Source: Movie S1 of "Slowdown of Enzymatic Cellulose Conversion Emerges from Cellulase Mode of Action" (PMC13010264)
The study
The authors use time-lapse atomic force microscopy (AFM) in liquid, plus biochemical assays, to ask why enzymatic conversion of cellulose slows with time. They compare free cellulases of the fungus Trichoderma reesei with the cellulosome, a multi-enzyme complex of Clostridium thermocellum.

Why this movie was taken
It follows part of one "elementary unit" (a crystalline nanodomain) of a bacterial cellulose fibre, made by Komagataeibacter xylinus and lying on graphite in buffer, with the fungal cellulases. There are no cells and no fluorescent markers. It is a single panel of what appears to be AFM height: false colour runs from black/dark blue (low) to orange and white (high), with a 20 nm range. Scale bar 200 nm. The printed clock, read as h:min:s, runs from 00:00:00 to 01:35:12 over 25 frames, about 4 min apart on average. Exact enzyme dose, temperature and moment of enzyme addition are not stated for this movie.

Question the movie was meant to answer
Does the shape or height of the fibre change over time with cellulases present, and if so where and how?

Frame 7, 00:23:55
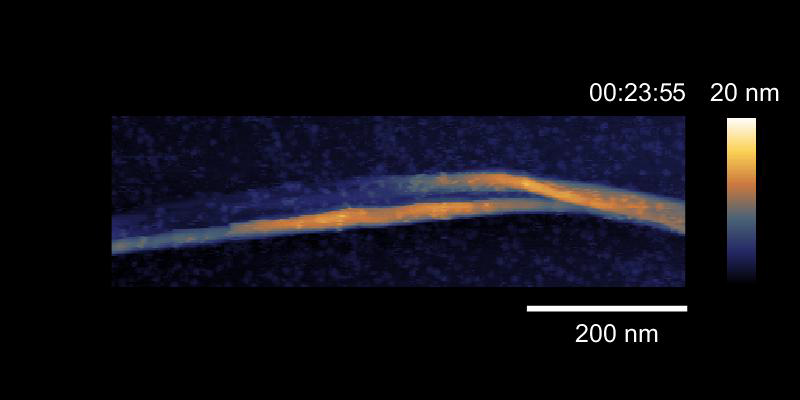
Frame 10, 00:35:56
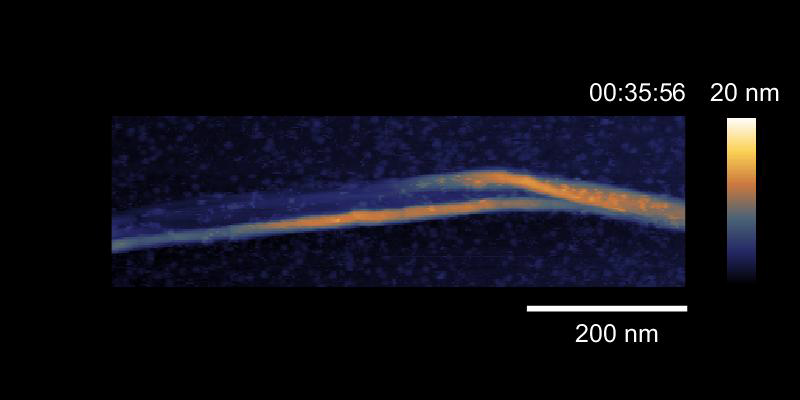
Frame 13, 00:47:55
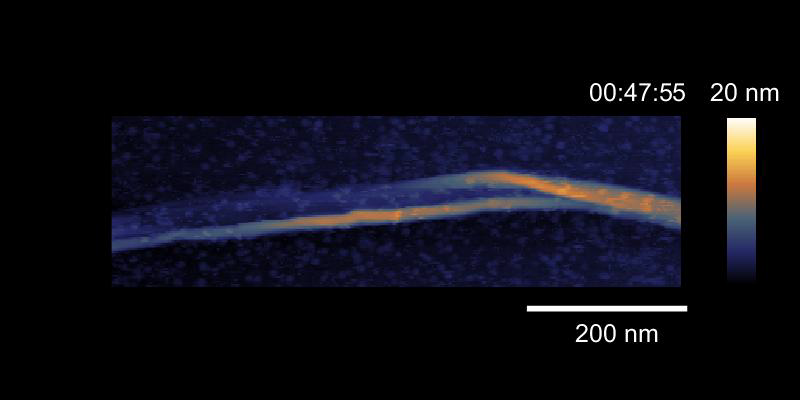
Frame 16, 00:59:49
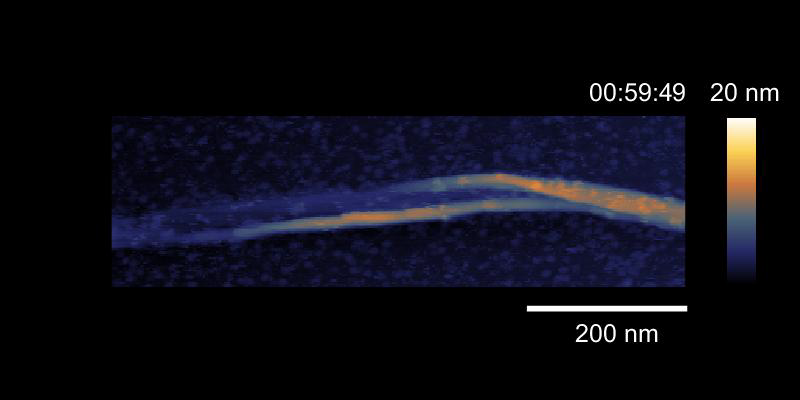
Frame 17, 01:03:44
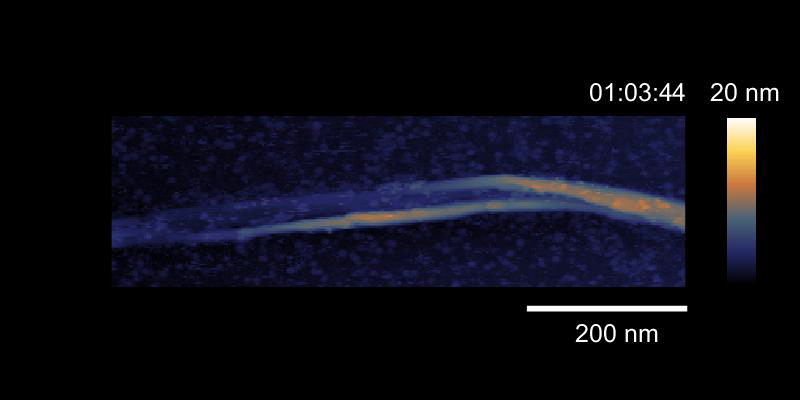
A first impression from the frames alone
The fibre is hollowed from within: the gap opens while the outer envelope near the junction stays nearly fixed. Near the junction the distance between the two outermost edges changes little, while the gap widens and its apex creeps into the bundle. The strands are therefore not pulling apart; material is being removed along an internal line. In the late scans the gap floor there is a shelf above the graphite, so the cut does not go to the base. A single elementary unit could contain a weaker internal boundary that enzymes open like a zip. The crest also crosses the bundle diagonally from outer to inner side, which suggests that this boundary follows a twist or an overlap.

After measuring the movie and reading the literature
Enzymes deepen a seam between two cellulose strands
While enzymes digest a cellulose fibre, the groove between its two strands deepens and lengthens, but the outer width stays nearly fixed only along a very short stretch, so this looks like peeling along a seam that was already there and not hollowing of a single crystal.

Two things cannot be tested here: whether the change needs enzyme (no enzyme-free movie exists) and what lies beneath the surface, since the tip sees only the top. What follows is about shape; cause is inferred.

A fibre of bacterial cellulose lies on graphite as two strands that meet at a bend. The first reader saw the gap grow while the outside stayed put, and proposed hollowing along an internal boundary. I converted the colours back to height and compared 27 cross-sections, early against late. The gap is new or deeper in 13. It combines with a nearly unchanged outer width (5-6% narrower) in only 3, next to the junction, along about 25-40 nm. There a dip absent early ends with a floor of about 3 nm, and the middle third of the section loses 54-58% of its area. The bundle widens in none, so the strands are not being pulled apart.

Elsewhere the outline shrinks. To the left it narrows by about 30%, because the upper strand is eaten from its outer side; just right of the junction it narrows by 11-16% without a resolved gap. The gap was already present in the first scan. Frames 18-23 are drawn 1.57 times too high, but the comparison avoids them. A change of tip does not explain the gap: a tip blunt enough to hide it would have made the early fibre much wider than seen, and could not restore the lost height.

The simplest account is two fibrils crossing at a twist, with enzymes peeling every exposed side face, including those facing the cleft. Undigested fibres show such crossings (Fig. S3). A weak plane inside one crystalline unit is not needed: the paper outlines only the lower strand as its unit.

In Movie S3, 4 of 6 positions change from one crest to two, but outer width falls 9-18% and only 1 of 4 passes the same limit. Movie S2 ends as two thin strands by eye; the cellulosome movies were judged only by eye.

The paper shows this split in Fig. 4A and S14 and says the bundle thins 'into individual fibrils'; Fig. 5 and S19 plot only stiffness, volume and activity. The nearest earlier paper, from the same group, reports outer fibrils removed with the interior largely intact, and attack often starting at internal defects. What remains new is a short measured stretch of seam attack. The needed test is repeated sharp-tip profiles across twists, before and without enzyme.

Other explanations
1) Unzipping of a weak boundary inside one continuous unit: about 12%. For: x=540-560 had no resolved gap early and a 3 nm floor late; Movie S3 goes from one peak to two. Against: the cleft exists at t=0 next to it, and a seam under an overlap is hidden from the tip. The deciding test, profiles of the same twist in undigested fibres with a sharp tip, cannot be run on these files.
2) Tip effect as main cause: about 8%. Test run: dilating the late profile with spherical tips. R=5 or 10 nm leaves the gap visible (x=560 floor 3.2-3.4 nm); R=20 closes it at x=560 but makes the width 50.5 nm (early 41.1), and even R=40 leaves it open at x=540. Peak height stays 7.0-7.6 nm against 11.9-12.6 early. So a change of tip alone fails. A finer groove could still be hidden early, and the test assumes a spherical tip.
3) Mechanical separation: about 4%. Against: 0 of 27 sections widen. Sliding or rotation of one strand over another is not excluded.
4) Display or drift artefact: about 4%. The x1.57 step is real, but frames 1-3 and 24-25 lie outside it and widths are free of drift.

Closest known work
Nearest: PMC8576811 (opened), same group, T. reesei cellulases on bacterial cellulose by real-time AFM. Same: lateral ablation of fibrils and thinning; attack often starts internally at defects. Differs: outer fibrils go first, internal structure stays 'largely intact', and larger deformations are not attacked faster; no seam measured. What is left as new: one measured case where a gap deepens while the outline changes 5-6%, over about 25-40 nm.
PMC13010264 (opened): source; same fibre and split shown, seam not measured.
PMC5815216 (opened): LPMO deepens and widens grooves and splits ribbons; TlCel7A alone caused no separation. Similar shape change, different enzyme.
PMC4828794 (opened): CBH I peels from surface cracks; cites attack inside pores and fissures as an idea.
PMC2844368 (not opened, abstract start only): access to buried cellulose.

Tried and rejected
Raw heights in frames 18-23 (display step). Single-frame widths near the noise level (outlier 75 nm at x=520, frame 24). Apex at prominence 0.4 nm (noisy). Absolute edge positions (frames registered by cross-correlation). Late width at x=400-410 in a check (-73%) because the upper strand fell below threshold. Tip blunting as sole cause. My earlier wording 'nearly constant width' for Movie S3, now narrowed. First Movie S3 script failed and was redone.

